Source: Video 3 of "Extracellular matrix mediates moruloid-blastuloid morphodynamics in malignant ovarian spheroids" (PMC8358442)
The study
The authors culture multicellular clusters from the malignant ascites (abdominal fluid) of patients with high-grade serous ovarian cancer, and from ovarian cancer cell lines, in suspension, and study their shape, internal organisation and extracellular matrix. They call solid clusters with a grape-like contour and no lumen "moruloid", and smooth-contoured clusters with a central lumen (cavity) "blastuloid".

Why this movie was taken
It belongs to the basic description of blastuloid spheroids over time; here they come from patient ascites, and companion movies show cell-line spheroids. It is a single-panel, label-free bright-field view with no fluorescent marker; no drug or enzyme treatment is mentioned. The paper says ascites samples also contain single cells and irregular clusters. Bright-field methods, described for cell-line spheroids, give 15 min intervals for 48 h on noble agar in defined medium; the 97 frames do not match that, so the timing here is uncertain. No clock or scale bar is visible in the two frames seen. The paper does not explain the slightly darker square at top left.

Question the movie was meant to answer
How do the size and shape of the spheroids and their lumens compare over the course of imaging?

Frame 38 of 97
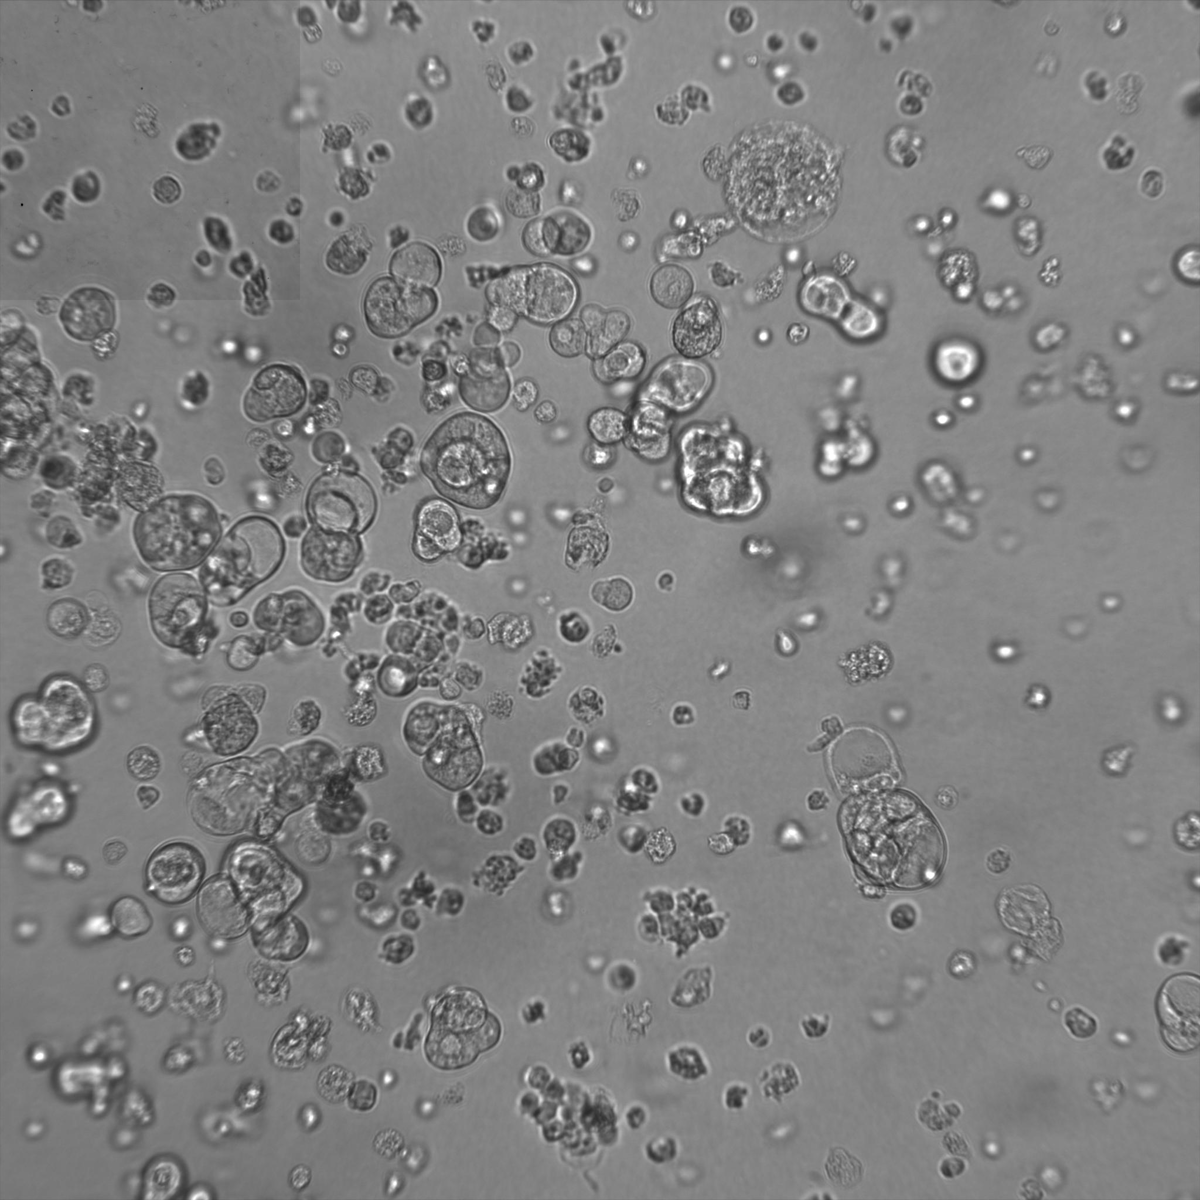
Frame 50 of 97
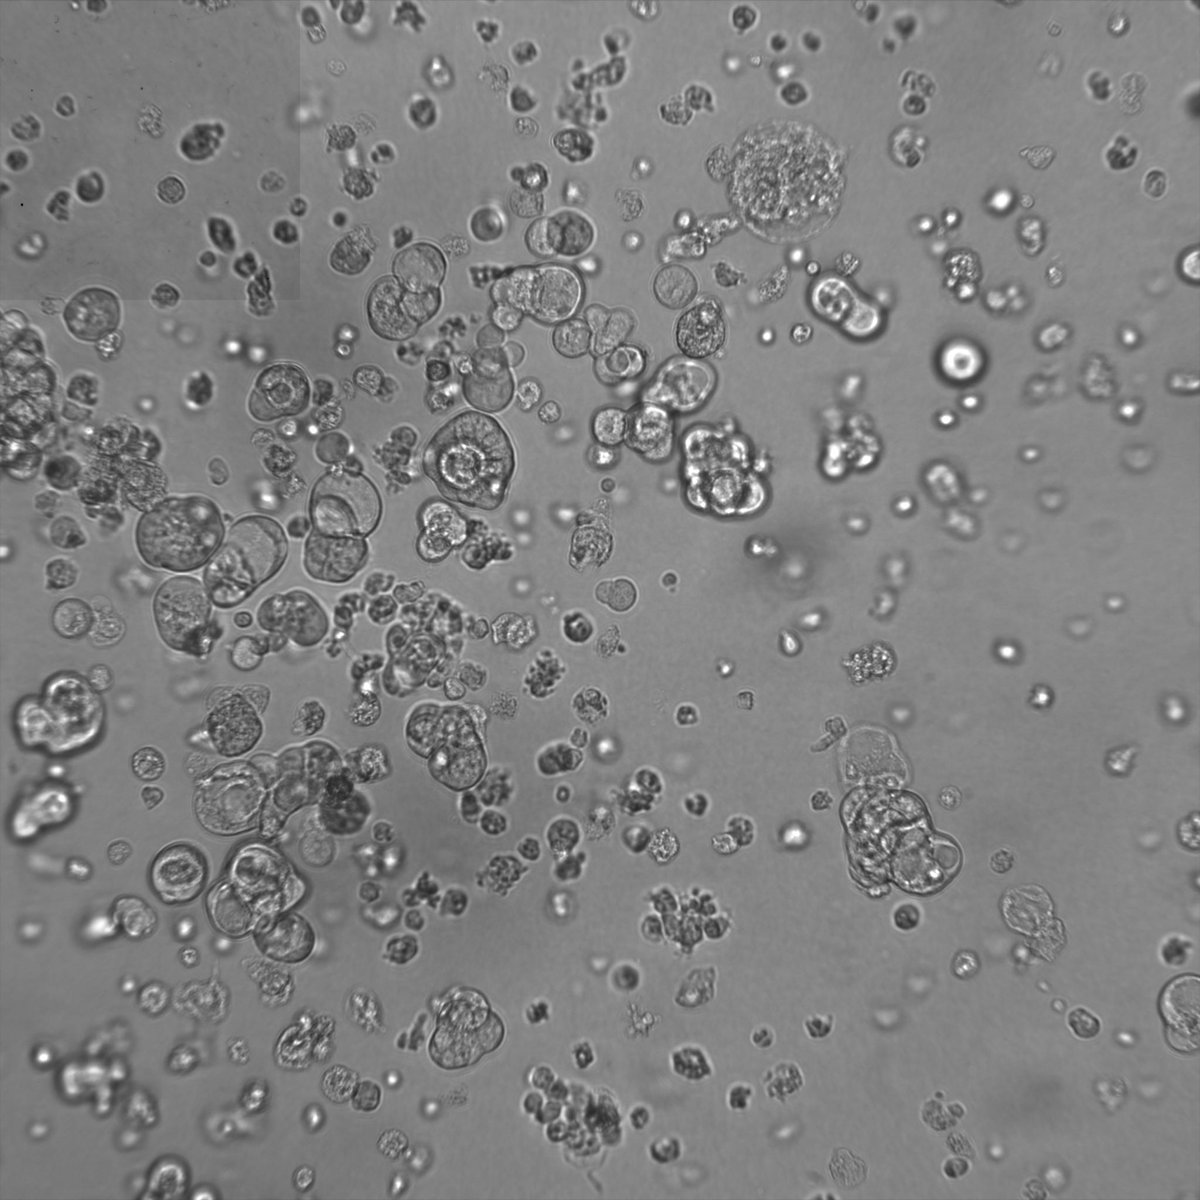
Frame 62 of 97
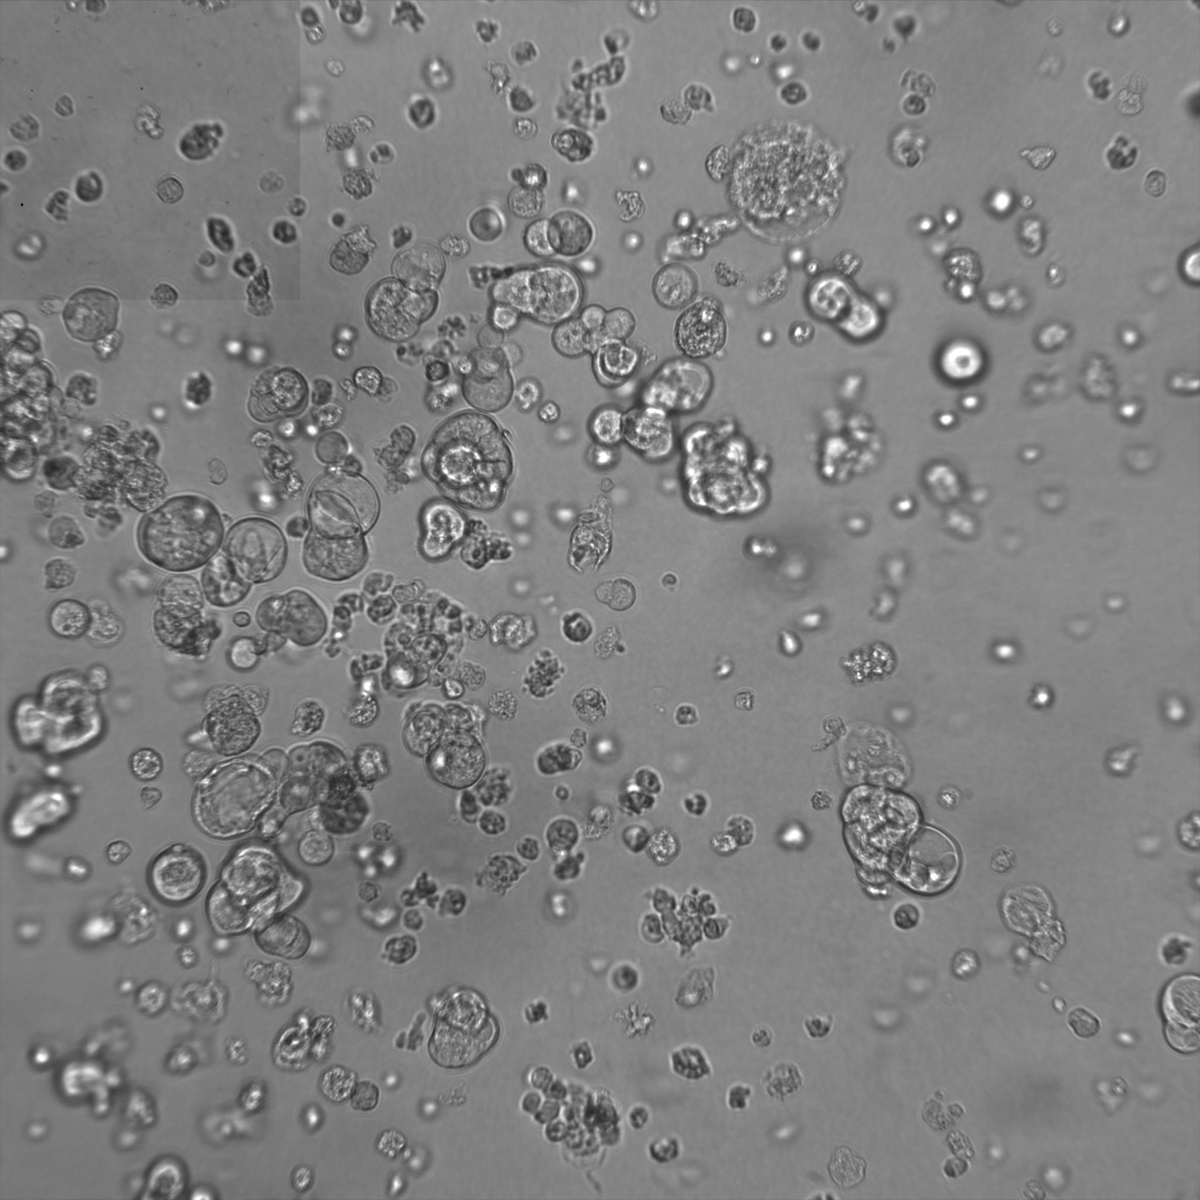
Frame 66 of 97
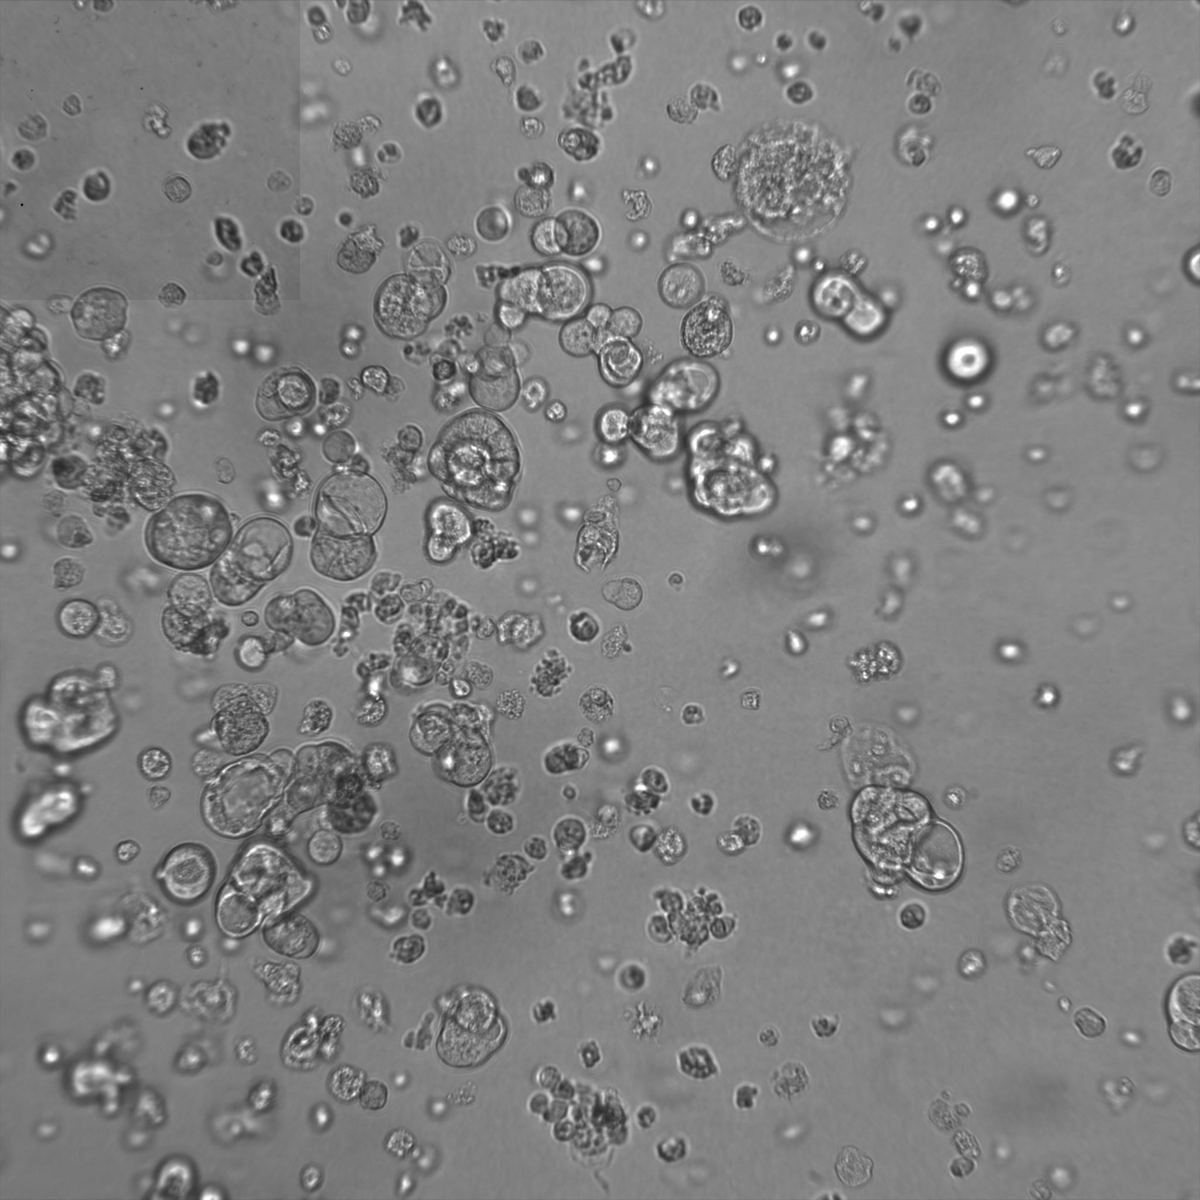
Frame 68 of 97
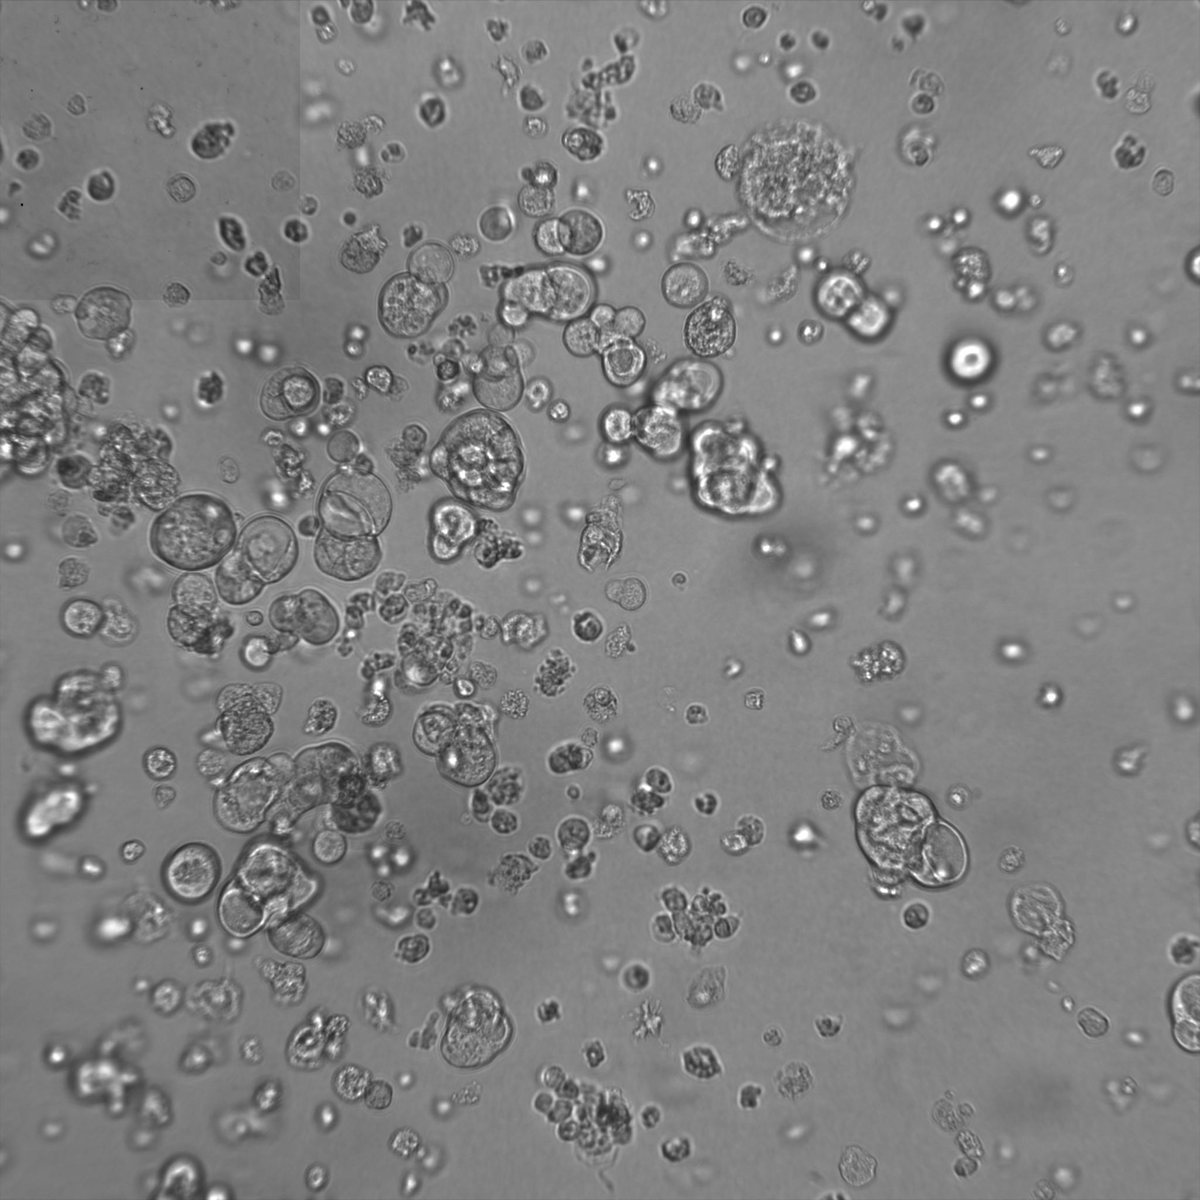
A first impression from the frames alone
Reversible bulging gives way to a persistent inner compartment that squeezes the remaining space into a dark crescent. Seen: up to about frame 36 a dome at one contact rises and flattens repeatedly. From about 38 it is a lens that still varies but no longer disappears for long. By 81 it almost fills the sphere, and in the last frames a dense crescent lies between the inner edge and the outer wall on the side away from the partner. Known: a large vacuole can push cytoplasm or a nucleus into a signet-ring-like crescent. Inference: the body may switch from oscillating protrusion to sustained filling, with the outer contents compressed or concentrated. This would explain large inner growth with only slight outer widening. The focal change near 72 may contribute to the darker rim.

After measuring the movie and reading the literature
Inner bubble fills sphere, then outer rim darkens
In one cluster of cells from a patient's abdominal fluid, a clear bubble inside a clear sphere repeatedly swelled slowly and dropped back within one frame, then grew without a reset until it nearly filled the sphere, after which a dark rim appeared on the far side as the whole sphere began to shrink.

The key test of mechanism could not be run: there is no dye, membrane label or 3D view, so what the two compartments are remains unknown. What follows concerns one object.

In a patient ascites sample, a clear sphere is joined to a granular cell mass. After drift correction a second, equally clear compartment is seen inside it, seated on the contact. Its edge rises over several frames and falls within one. I count four clear drops, for example 52 to 36 px at frames 34-35 and 50 to 29 px at 47-48. Three later flags are not counted because tracking was poor. Two drops occur with image registration nearly still, so focus is an unlikely cause.

The first reader placed the switch at frame 38. Drops continue at 40 and 48, with a low at 64; sustained growth starts from there and reaches the far side by 87-88. The sphere radius grows only from 36.7 to 40.1 px, while the partner flattens.

The crescent is real. Far-wall darkness doubles between frames 77 and 97 while the near wall barely changes, and 11 other clusters show only small changes. Squeezing is at most part of the cause: the leftover space stayed as clear as medium until about 81-84, and the strong darkening came after 88, as the inner edge retreated and the sphere shrank. Thickening of cell material during recoil fits this order, but this was not tested directly.

At none of the four drops did the sphere shrink as expected from venting outward (changes -0.10 to +0.45 px; noise SD 0.37; expected about 1.3-1.9), and the partner did not swell. I infer that fluid stayed inside. Against this, a narrow-arc fit moves one value by more than 1 px, and lens depth is unknown.

The full sequence was found in none of four other movies opened, two of which were only sampled. One of four resolvable balloons in Video 4 has a shrinking and re-expanding inner cavity with a granular crescent and nucleus-like ring, which keeps a vacuole in a swollen cell possible. Video 5 is less clear.

The source reports fluctuating lumens; Figs 1, 2, 4, S1 and S2 do not show this sequence. The nearest opened paper, PMC12590526, describes sharp collapse and slow recovery of single lumens exchanging fluid with the outside. This is a new case of a known kind; internal resetting followed by take-over is what remains unusual.

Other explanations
Overlapping spheres rolling past each other, about 8%. For: single-plane view; V4 object D is such an overlap. Against: one-frame drops, edge anchored at the contact, circle centre moving only a few px over the drops.
Focus or illumination artefact: about 3% for filling, 8% for the crescent. For: focus varies with drift, and a neighbour's rim is partly focus-sensitive. Against: stable near wall and 11 other clusters with small changes.
Bleb or invading partner cell, about 12%. For: arises at the contact; crescents are typical of cell-in-cell (abstracts); partner flattens during filling. Against: interior about as bright as medium (median 121-154 vs 137; 129-141 from frame 72), no nucleus resolved, partner persists to 97, and partner dimensions do not change at the 4 drops.
Giant vacuole in a swollen cell, about 30%, overlapping the best explanation. For: nucleus-like ring and granules in V4 object C. Against: no cell boundary or membrane marker; cannot be told from a lumen.

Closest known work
PMC12590526 (opened, passages), nearest: OVCAR-3 blastuloids show sharp lumen collapse and progressive recovery by fluid exchange with the exterior; cells squamous when expanded, columnar when collapsed. Same: slow rise, sharp fall, wall thickening on shrinkage. Differs: one lumen, outside exchange. Left as new: a nested compartment that resets with sphere size nearly unchanged and then takes over, in 1 patient object.
PMC8358442 (source, opened): general lumen fluctuation in this movie.
PMC12238380 (opened, passages): several lumens become one by fusion, pressure-driven in MDCK and pancreatic spheres. Differs: fusion, not a sweeping partition.
Abstracts only: PMC8445475, cavities exchange fluid and coarsen; PMC6008045, slow inflation and rapid deflation of the zebrafish endolymphatic sac; PMC8664257, Hydra inflation cycles; PMC9944300, inverse-bleb model of giant vacuoles; PMC7563411 and PMC10907354, entosis with crescent outer nucleus.

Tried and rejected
Frame 38 as the switch: rejected (drops at 40 and 48, low at 64). Crescent as focus effect: not supported (near wall; 11 other clusters). Crescent as purely compressed clear space: not supported, since it keeps widening and darkening while the inner edge retreats. Partner taking up the fluid at drops: not supported. Outer-fluid texture test: invalid, background patch contained debris (SD 15-22). Edge tracking before 28 and through 51-63: unreliable, judged by eye; the 3 further flagged drops are not counted. Radius before about 27 is affected by focus, so no trend is claimed. Not possible here: 3D volumes, fluid dye, membrane or nuclear labels, refocusing.

